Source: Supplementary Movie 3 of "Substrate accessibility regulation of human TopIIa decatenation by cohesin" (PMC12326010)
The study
The authors use quadruple-trap optical tweezers with confocal fluorescence to study how purified human proteins, including topoisomerase II alpha and cohesin, act on two DNA molecules that cross or are braided. There are no cells.

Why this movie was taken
It is a cohesin assay without topoisomerase. Two lambda DNAs (48.5 kb) are each held between a pair of polystyrene beads (the large round objects). The DNAs are crossed, not braided, by swapping the positions of two beads, then incubated with 2 nM ATTO647N-labelled human cohesin (the card in the movie reads "ATTO674N"), 4 nM NIPBL (a truncated MBP fusion), 1 mM ATP and 0.1 nM YOYO DNA dye. The two beads are then returned to their original positions, and the DNAs are later moved into 1% SDS, which denatures protein, and imaged again with YOYO. Text cards announce the steps. Colours are not stated; cyan is probably YOYO on DNA and magenta probably the cohesin channel, in which beads also appear. The yellow number is probably seconds and may restart at each step. No scale is given for the movie.

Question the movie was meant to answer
How are the two DNAs arranged at each step, and where is the cohesin signal?

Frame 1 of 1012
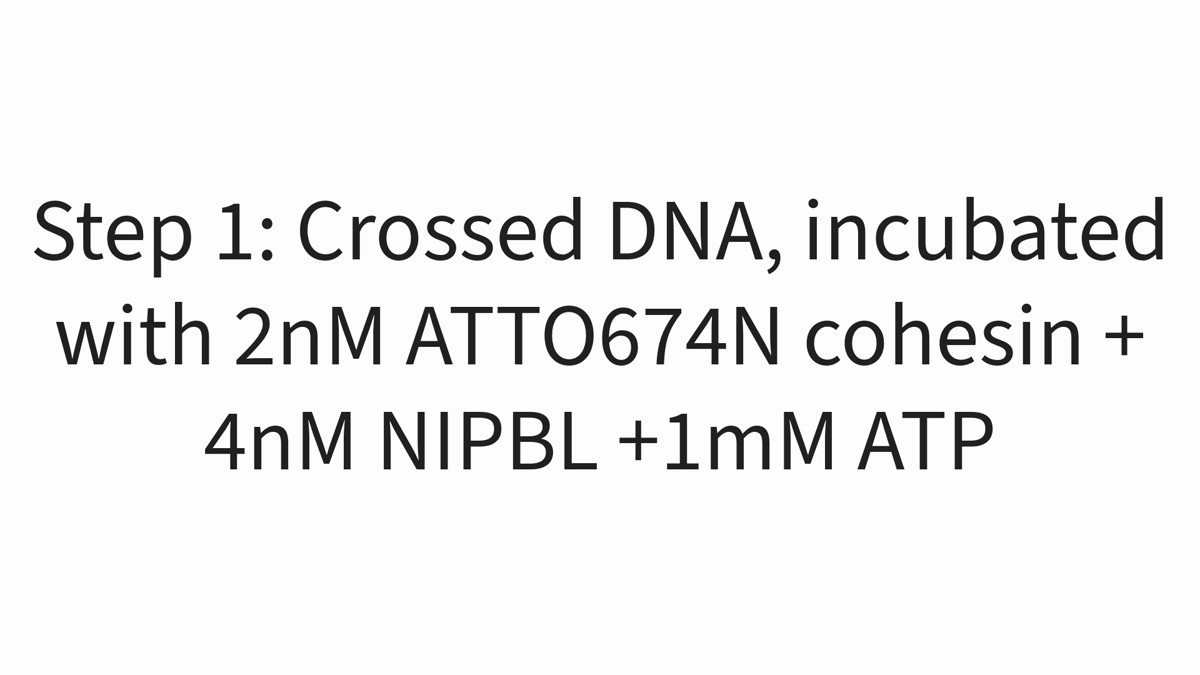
The system is two lambda DNAs, each 48.5 kb and tethered between two trapped beads, with purified human cohesin and no cell around them. Cohesin is a ring-shaped SMC complex whose ATPase is stimulated by NIPBL. From other work, cohesin with NIPBL and ATP can load onto DNA and extrude loops, and cohesin can also entrap DNA or bridge two duplexes, activities that underlie chromosome folding and sister chromatid cohesion.

Here the DNAs are crossed by swapping two beads, giving cohesin a site where two duplexes touch. Because the DNAs are crossed rather than braided, returning the beads should separate them unless something holds them together. With no topoisomerase to pass one duplex through another, and the ends held on beads, a persistent connection would point to a cohesin bridge, though other protein-mediated sticking is possible. SDS then tests this: a protein link should fail when denatured, whereas DNA entanglement should survive.

The system is at the first step, which the card gives as crossed DNA incubated with 2 nM labelled cohesin, 4 nM NIPBL and 1 mM ATP, conditions that permit ATP-dependent loading. No DNA or cohesin signal is visible yet, so whether cohesin has bound, or favours the crossing, remains open.

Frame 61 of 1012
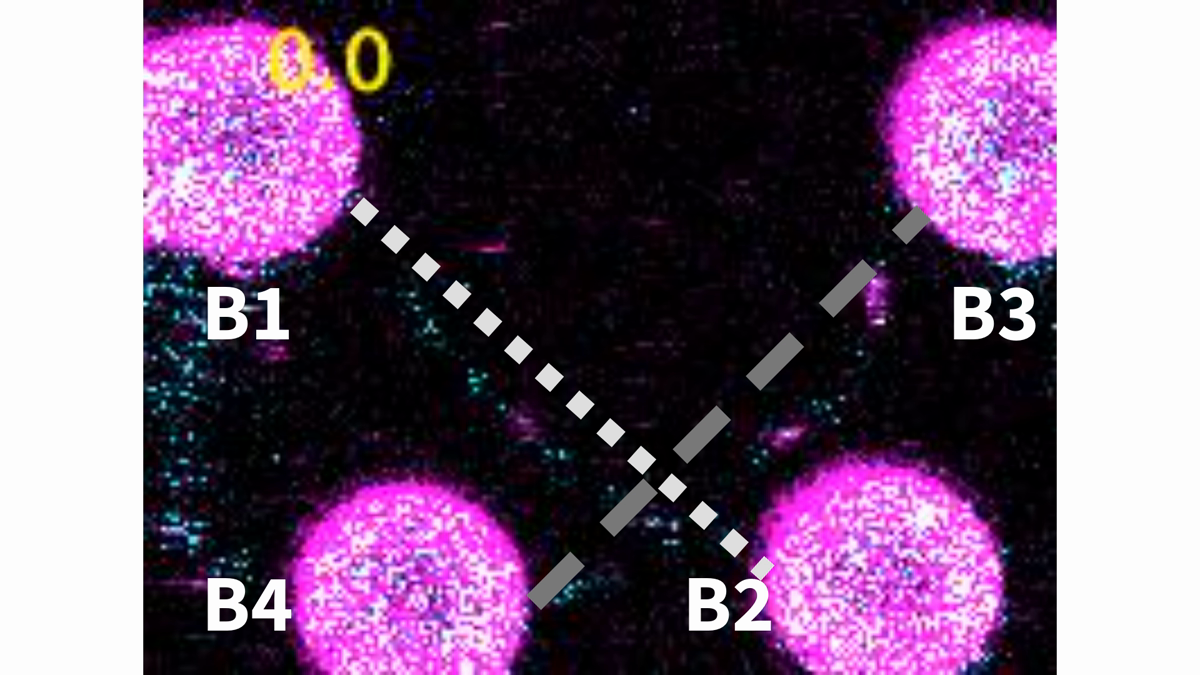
The two DNAs are crossed, one running from B1 to B2 and the other from B3 to B4; the broken lines are drawn guides. The faint, patchy YOYO signal bows away from these straight paths, so the DNAs are probably slack and fluctuating. Low tension would let the duplexes touch and would suit cohesin, since in other single-molecule work loop extrusion stalls at well below a piconewton.

Cohesin appears as a few separate spots, two near the B3–B4 DNA and one near the B1–B2 DNA, which suggests that some complexes have bound along the arms. No distinct cohesin focus stands out at the crossing, though the guides cover part of it. The smeared spots may be cohesin carried by moving DNA during the scan, and a streak away from both DNAs may be unbound protein. The bead signal cannot be read as cohesin on DNA. With the clock at 0.0, neither bridging nor looping can yet be judged.

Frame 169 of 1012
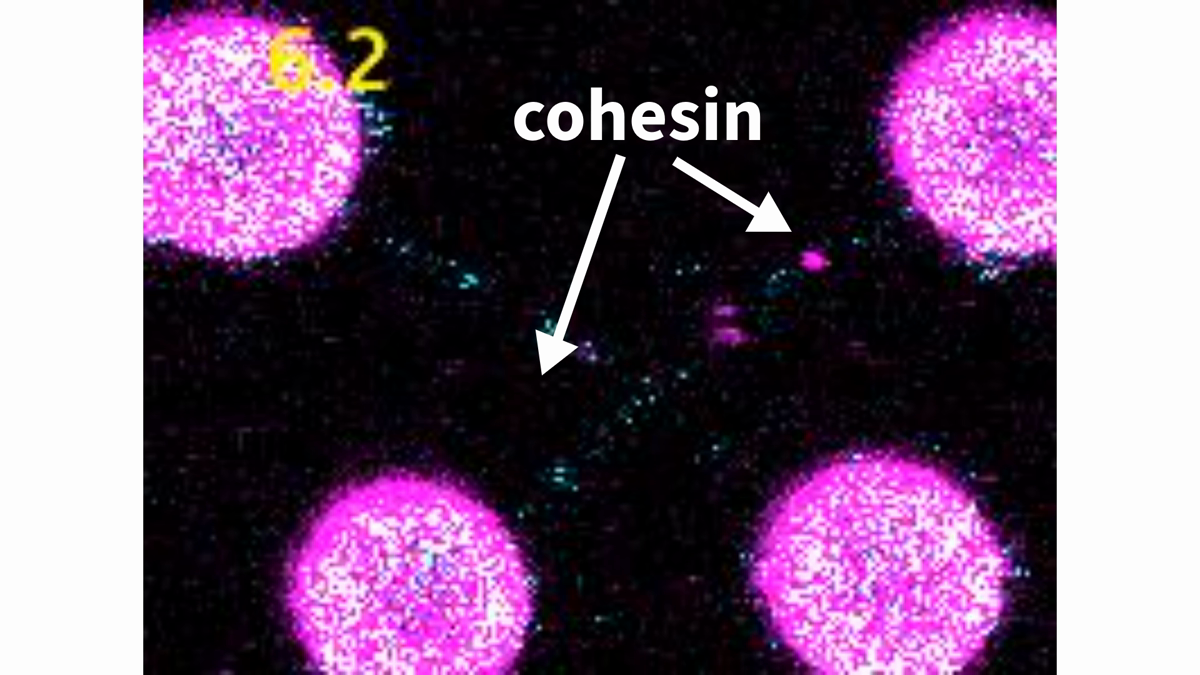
The cohesin spots stay with the two slack DNAs as these fluctuate, which supports the earlier reading that some complexes are bound along the arms. The clock returns to 0.0 and the same images replay with cohesin labelled, so only about 6 s is shown. By 3.1 s the middles of both DNAs have shifted the same way, away from B2 and B4, and two spots on the B3–B4 DNA and a fainter one on B1–B2 move with them. Thermal motion or residual flow probably drives this. The doubled spot is probably one moving during the line scan.

The two B3–B4 spots look closer together after 0.0, but then keep a similar spacing to 6.2 s. Refolding of slack DNA could explain this, so it is not evidence of loop extrusion. No distinct cohesin focus appears at the now uncovered crossing, although a dim or brief bridge could be missed; only pulling the DNAs apart will test for one.

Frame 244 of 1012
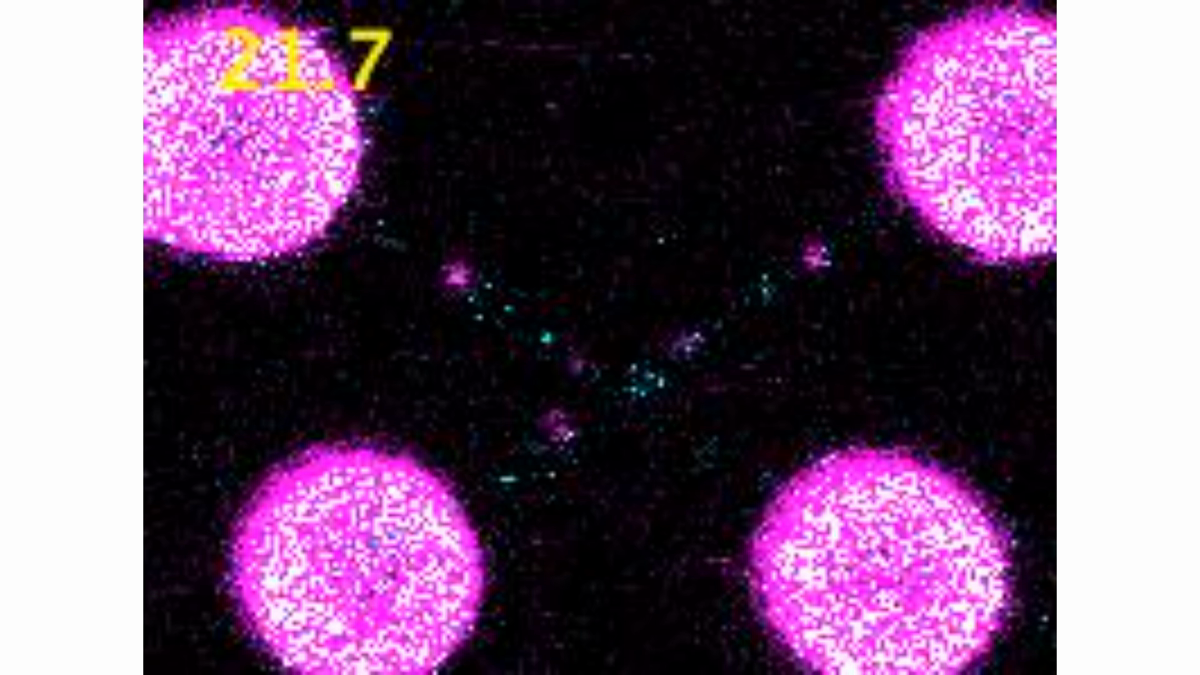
Cohesin is probably still loading onto the two crossed DNAs. A spot absent at 6.2 s appears at 9.3 s on the B1–B2 DNA, close to B1, and stays through 21.7 s, so it outlasts a chance encounter. New binding is the simplest explanation, although a bound complex could have drifted into focus. The distance between this spot and the fainter one nearer the crossing shortens by about a fifth between 9.3 and 18.6 s, then holds at 21.7 s. DNA between them could have been reeled in, but refolding of slack DNA would look the same, so this is not evidence of loop extrusion.

The crossing is clearest in YOYO at 12.4 s, yet no distinct cohesin focus appears there; binding remains mainly along the arms.

At 21.7 s the B3–B4 bead farther from that DNA's two established spots has moved outward, perhaps the start of repositioning. The inner spot simultaneously shifts toward the crossing, away from its partner, probably because slack DNA is being drawn along or refolding. Another spot appears on the arm beside the moved bead, but one image cannot establish stable binding or a bridge.

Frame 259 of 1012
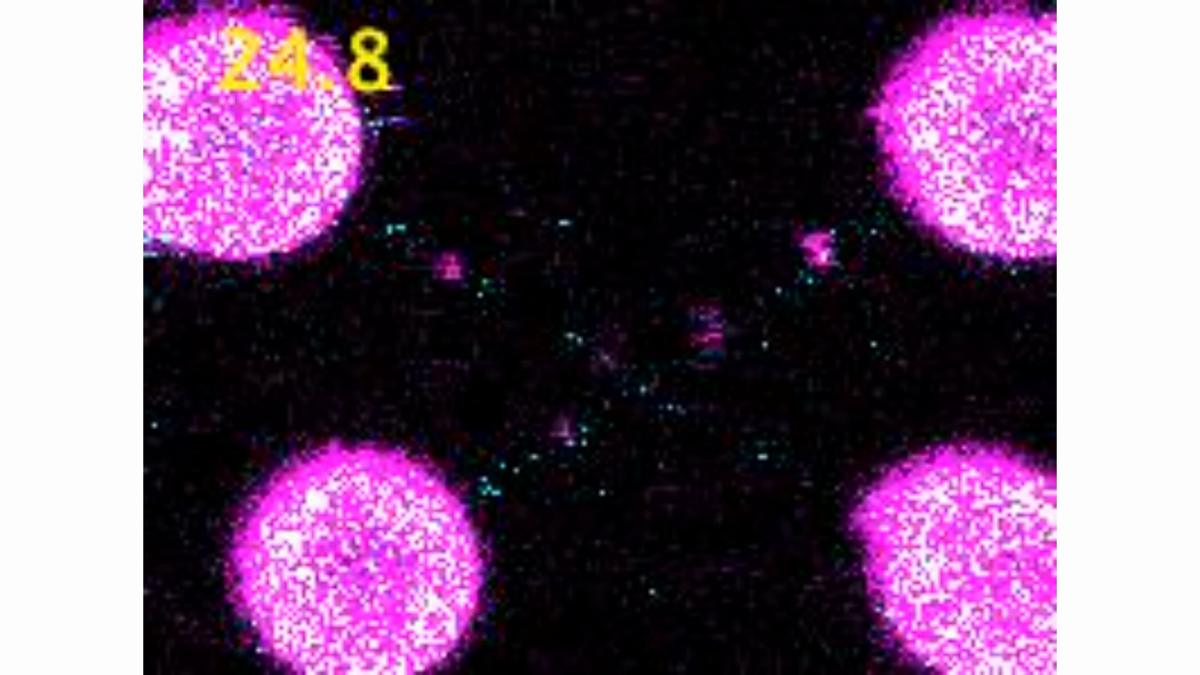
The two crossed DNAs are being drawn out: a bead at one end of the B1–B2 DNA has now moved outward too, matching the earlier move at the neighbouring B3–B4 end. This widens the cross without undoing it, because each DNA still joins diagonally opposite beads. The YOYO patches and cohesin spots now lie close to straight lines between bead pairs, so both duplexes have probably lost much of their early slack.

Cohesin rides along with the DNA. On B1–B2, the fainter spot shifts toward the moved bead while the spot near the stationary bead barely moves, so their spacing grows, as expected if slack DNA between them is pulled out rather than reeled in. The spot first seen at 21.7 s on the B3–B4 arm persists, supporting real binding.

YOYO marks the crossing, but no distinct cohesin focus sits there. A bridge remains untested until the DNAs are pulled apart.

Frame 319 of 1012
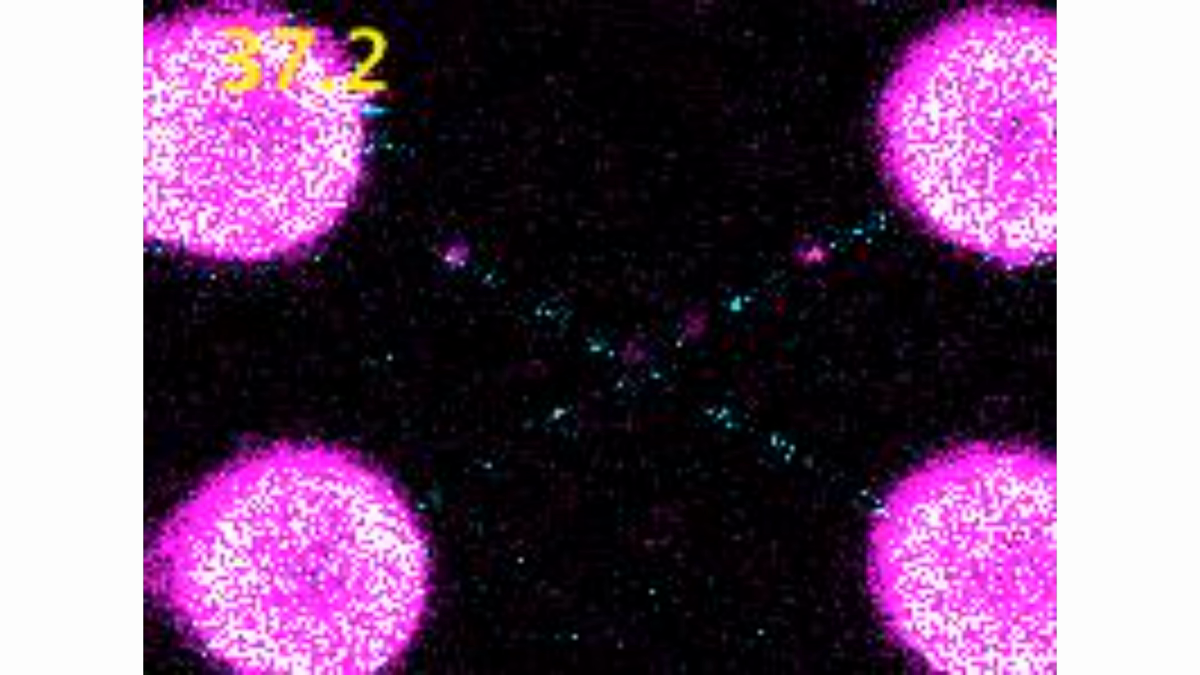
The two DNAs are still being drawn out and now follow nearly straight paths. The B3–B4 bead that moved first is pulled farther outward after 31.0 s, and by 37.2 s YOYO traces a straighter X in which the duplexes are still crossed, each joining diagonally opposite beads. A straight average path needs only modest tension, so it does not show that either DNA is fully stretched.

Cohesin near the bead ends holds its place, and the inner B3–B4 spot shifts only slightly toward the moving bead, as expected if more slack is being taken up. The newer spot on the arm beside that bead is last clear at 27.9 s; dissociation, bleaching or loss of focus could explain this, so it may have bound for only several seconds. Bright streaks at 31.0 s are gone by 34.1 s and are probably cohesin diffusing past or bound only briefly.

At 37.2 s a weak cohesin spot lies at or very near the crossing, probably the faint B1–B2 spot. This could be cohesin touching both duplexes, or cohesin on one DNA that happens to lie there; separating the DNAs must decide.

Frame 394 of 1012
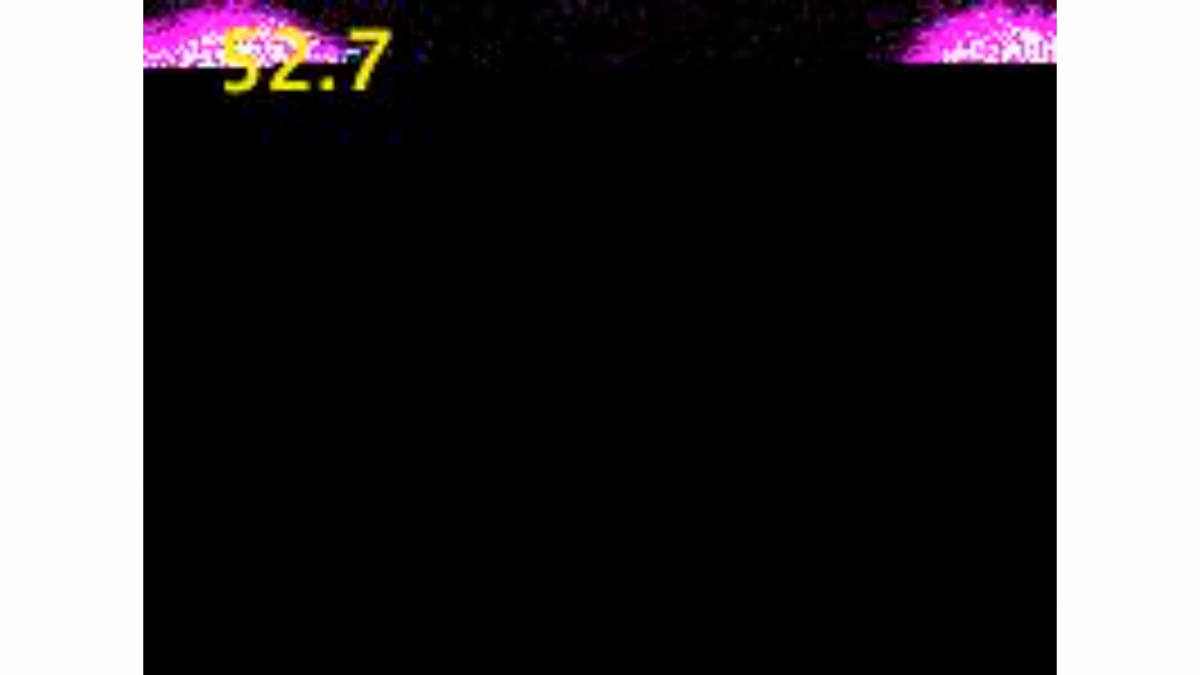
Cohesin reaches the place where the two DNAs cross, although only one scan shows it strongly. The beads hold still and both duplexes keep their extended X. No cohesin focus stands out at the crossing at 40.3 s, a spot lies just beside it at 43.4 s, cohesin signal is clear at or very near the crossing at 46.5 s, and a weaker signal overlaps YOYO there at 49.6 s. This strengthens the case for cohesin at the contact point, but it does not establish a bridge, because a complex on one duplex would look the same at this resolution.

The inner B3–B4 spot is hard to find at 40.3 s, and at 46.5 s weaker cohesin signal lies along B3–B4 on both sides of the crossing. Cohesin may have slid or been carried there along that DNA, or one complex may have bleached or left while another arrived.

The spots near the bead ends persist. The one near B1 barely shifts, while the one near B3 dims and lies slightly closer to the crossing at 49.6 s, without the steady approach that would suggest loop extrusion. The scan at 52.7 s stops before reaching the crossing, so the missing DNA and cohesin mean neither release nor rupture.

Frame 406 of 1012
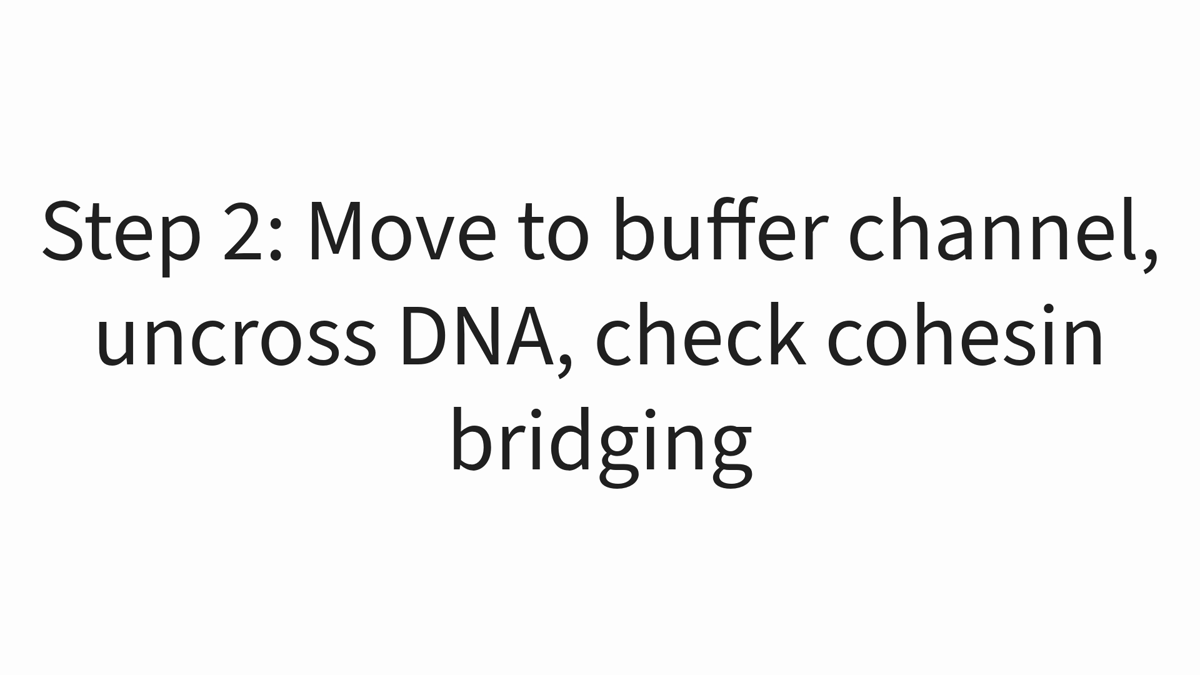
The two DNAs are not shown in this interval; the card says they are being moved to a buffer channel, where they will be uncrossed and checked for cohesin bridging. The move should take them away from free cohesin and NIPBL, so weakly bound protein can leave without being replaced, and cohesin that remains is more likely to be stably bound. The card does not say whether this buffer contains ATP, so continued ATPase activity cannot be assumed.

Uncrossing then asks what the crossing signal seen up to 49.6 s could not answer. If cohesin there sits on only one duplex, the two DNAs should part and run separately between their beads. If it holds both, they should stay joined, each bent toward the other, with cohesin at the junction. A junction without cohesin signal would be ambiguous, since unlabelled or bleached cohesin, or another DNA contact, could hold it.

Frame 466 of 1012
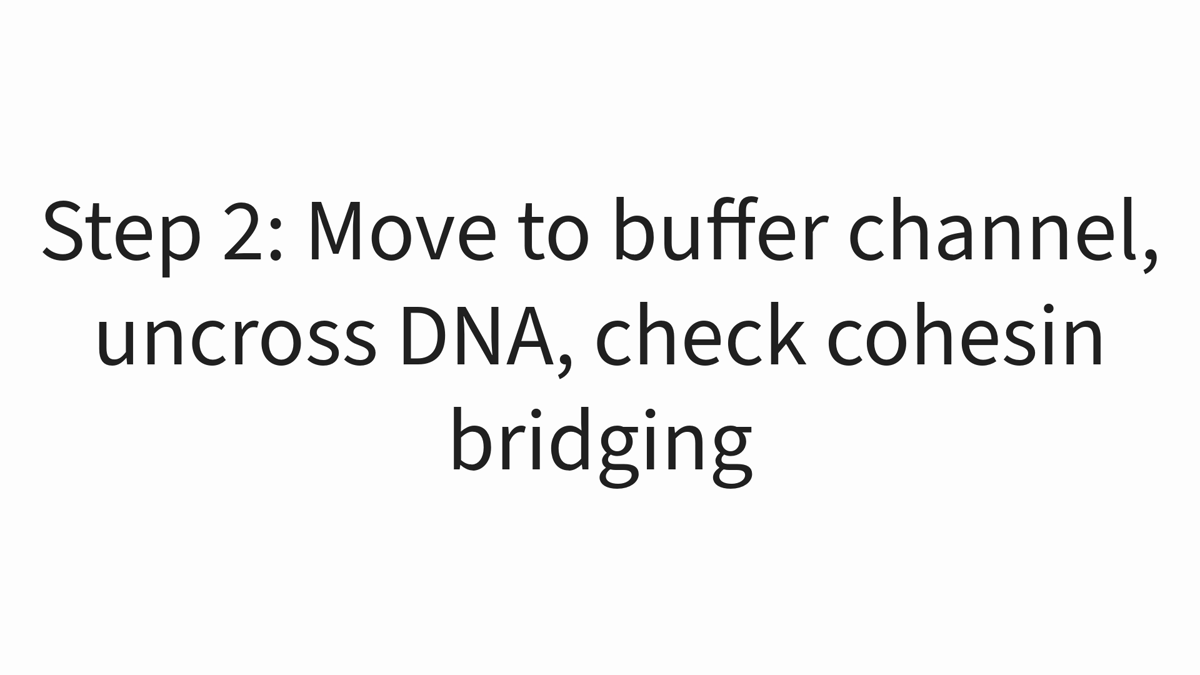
The DNAs and cohesin are still out of view, since the same card announcing the buffer move and uncrossing stays up throughout, so this interval adds no evidence about binding or bridging. Whether the cohesin seen at the crossing up to 49.6 s survived the move, and whether it holds one duplex or both, remains open. The time the card is shown also says nothing about how long the complexes spent in buffer, so it cannot be used to judge how stably cohesin is bound.

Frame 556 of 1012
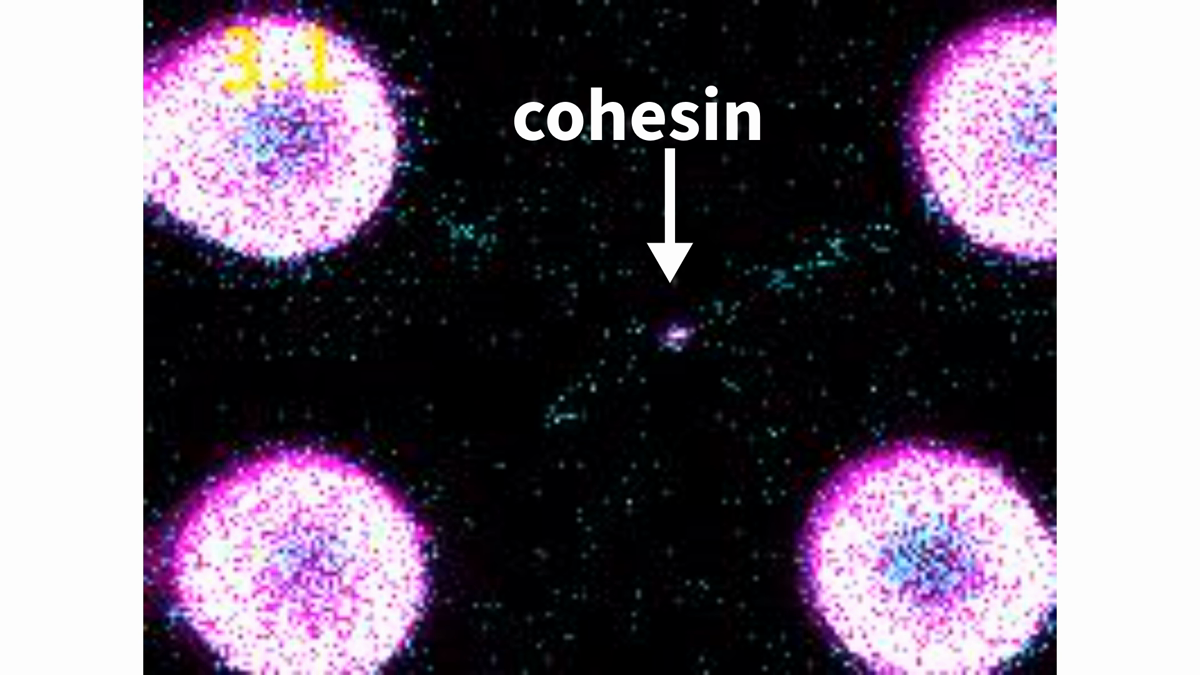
The two DNAs have been returned to their uncrossed arrangement, yet they remain joined, with cohesin at the junction. Each DNA's beads are now neighbours, so free duplexes should run separately from B1 to B2 and from B3 to B4. Instead, faint YOYO signal runs inward from the B2 side through the central cohesin spot toward B4, with weaker patches on the B1 and B3 arms, matching two duplexes bent toward each other as the guides draw them. The YOYO X alone would look like crossed DNA; the bead labels make it a bridge.

This supports the earlier crossing signal as cohesin holding both duplexes. The spot stays at the junction from 0.0 to 6.2 s, so the link withstands whatever tension bends the DNAs. Most arm spots are no longer evident, probably through dissociation or bleaching, although some could have moved to the junction. Whether one complex or several hold it, and whether by entrapment or direct binding, is unresolved; SDS must still exclude DNA entanglement.

